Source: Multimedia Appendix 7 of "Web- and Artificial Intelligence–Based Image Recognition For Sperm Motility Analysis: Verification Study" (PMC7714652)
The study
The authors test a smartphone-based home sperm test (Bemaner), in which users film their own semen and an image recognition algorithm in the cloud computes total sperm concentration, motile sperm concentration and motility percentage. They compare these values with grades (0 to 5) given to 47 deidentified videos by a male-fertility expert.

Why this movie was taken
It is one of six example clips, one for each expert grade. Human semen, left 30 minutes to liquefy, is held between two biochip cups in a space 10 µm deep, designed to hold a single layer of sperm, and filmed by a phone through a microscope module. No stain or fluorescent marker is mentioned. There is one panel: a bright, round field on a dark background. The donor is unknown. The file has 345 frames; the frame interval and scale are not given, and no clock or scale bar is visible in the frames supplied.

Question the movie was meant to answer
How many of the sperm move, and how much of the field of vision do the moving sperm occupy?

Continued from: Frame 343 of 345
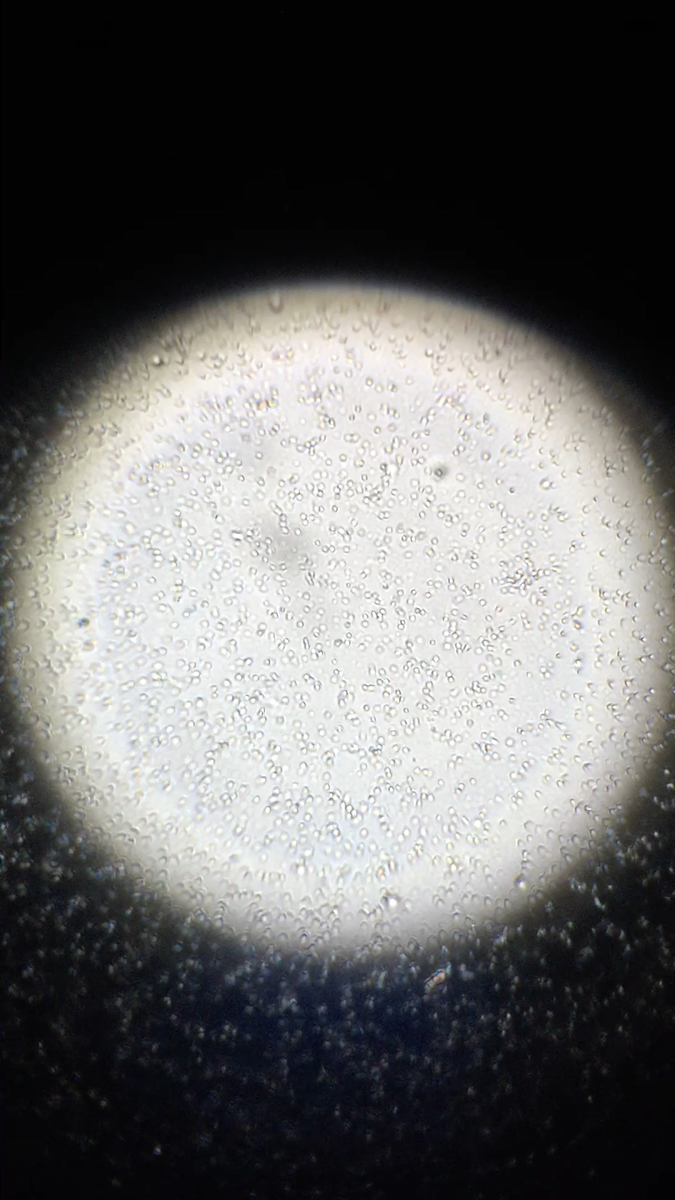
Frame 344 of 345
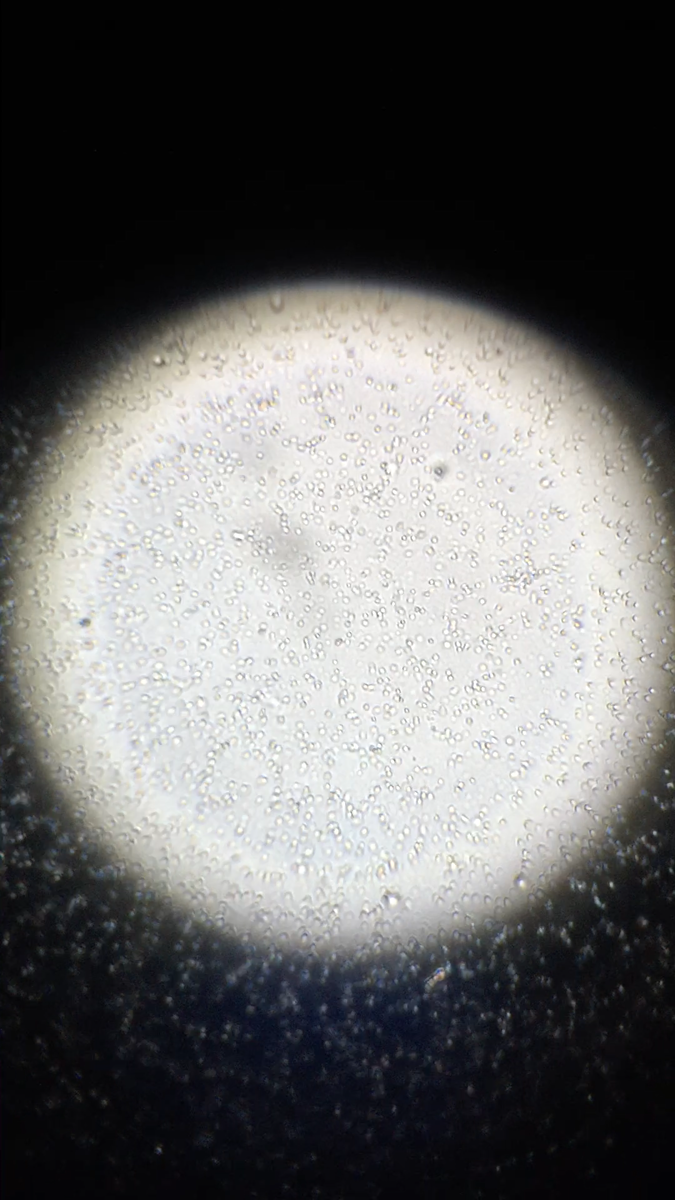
The sperm population again shows almost no change over this single step, and no cell can be shown to swim clear of its neighbours. The cluster toward the field edge, a tight row of three heads below it and most single heads and pairs can still be matched, and the large tailless body nearby shifts by no more than a small fraction of a head length. The members of the cluster also keep their places to within the flicker, as expected of a crowd whose core has travelled together and whose outline changes only gradually.

As the clip closes, the biology is best read as a dense, mostly unclumped sample carried by a slow, weakening current, with a minority of sperm visibly swimming, mostly upstream, and spread through the field. How many more swim unseen in the crowd stays unmeasured.

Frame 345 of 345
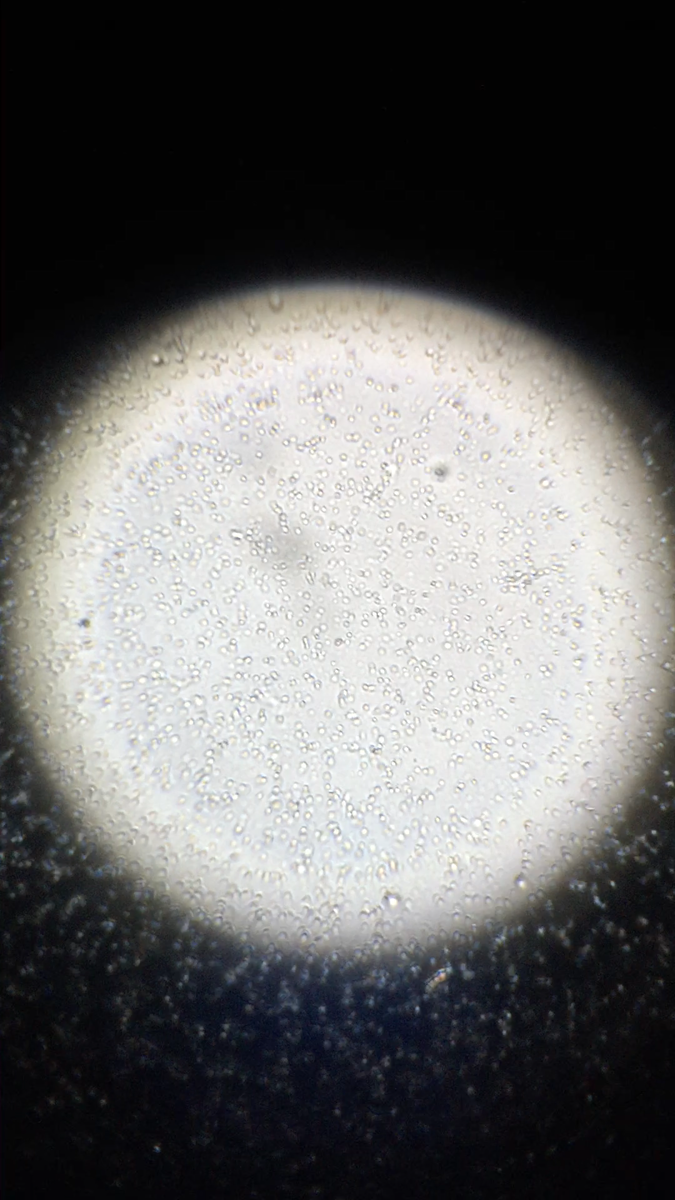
The sperm population ends the clip essentially unchanged over this single step, and no cell can be shown to swim clear of its neighbours. Near the field edge, the short row of heads, the ring of heads around a nearly empty patch and the large tailless bodies all keep their places to within a small fraction of a head length, so neither the slow current nor flagellar thrust registers here. Some points of scattered light beyond the lit area change in brightness, but rolling heads cannot be told from flicker.

The final frame therefore neither strengthens nor weakens the case for motility. That case rests on single heads followed over many frames as they move against a current that carries their neighbours the other way. ATP-driven flagellar beating in a minority of visible sperm is the cause, but the full motile fraction, and how much of the field the swimmers occupy, stays unmeasured.

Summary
Human sperm swim when dynein motors, fuelled by ATP, bend the flagellum. Here a dense, mostly unclumped population is carried by a slow current, and a minority of its sperm swim through it, mostly upstream. No clock is available, so times are frame numbers. From frame 1 to 345 the round tailless bodies, which cannot swim, mark the flow. They advance about four to four and a half head lengths per 43 frames, roughly 33 in all, with no surge or stop, but the current weakens by about a fifth.

Over single-frame steps (1–2, 30–32, 61–62, 311–312, 342–345) almost every head can be matched. With the drift removed, most heads keep their places for many frames, as near frames 201–229, while others travel past them. The swimmers gain about a sixth of a head length per frame, roughly 25 µm per second if filmed at 30 frames per second. Some heads only lag the flow and could be near-wall or dragging cells. I saw no clear slowing of the swimmers that would suggest ATP depletion.

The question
The movie answers this partly. Some sperm certainly swim, because single heads make net headway against the current. Of the heads that could be followed for 12 frames, about five in six went with the flow, about one in twenty clearly moved on its own, and about one in forty made net headway upstream. These are lower bounds for swimming, since about four in ten candidate heads were lost to crowding, flicker or fast movement. After 20 frames about half of the sharp heads were still where the flow should have put them. That makes swimmers probably at most about half, and I would not give a percentage. Swimmers occur in every part of the well-lit field. The other example clips carry grades 0 to 4, so this one is by elimination the grade 5 example. The drift also moves dead sperm, so an algorithm that did not subtract it could overcount motile cells. Filming after the flow stops, at a known frame rate, would settle the count.

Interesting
First, about eight in ten of the clearly independent heads point within 45 degrees of upstream, and very few point downstream. In other work shear near a surface turns human sperm upstream (PMC4031982), without a change in flagellar beat or calcium (PMC4804285). Rheotaxis is therefore likely here, and I am fairly confident of the heading but not of the mechanism. Stopping or reversing the flow should scatter or flip the headings.

Second, larger round bodies travel among the sperm in most frames. They could be leukocytes, whose oxidants can harm sperm in other studies, immature germ cells or droplets. I am confident they are carried passively, but not of their identity. Peroxidase or CD45 staining, with a germ-cell marker, would distinguish them.

Third, a tight group of heads rides the current with a lasting core. It gathers more heads between about frames 248 and 295, and its outer members then come and go. Weak agglutination through mucus, debris or antibodies is possible, but so is a chance crowd. My confidence is low. A mixed antiglobulin test for anti-sperm antibodies would help.

Fourth, a dark particle near the field edge creeps at about a fifth to a quarter of the local flow throughout. It is probably dragging on a cup surface; the lag is clear, the cause is a guess. Sperm might stick there too and be misjudged as immotile. Coated cups or inert beads could test adhesion, and a viability stain would show whether stuck sperm are alive.

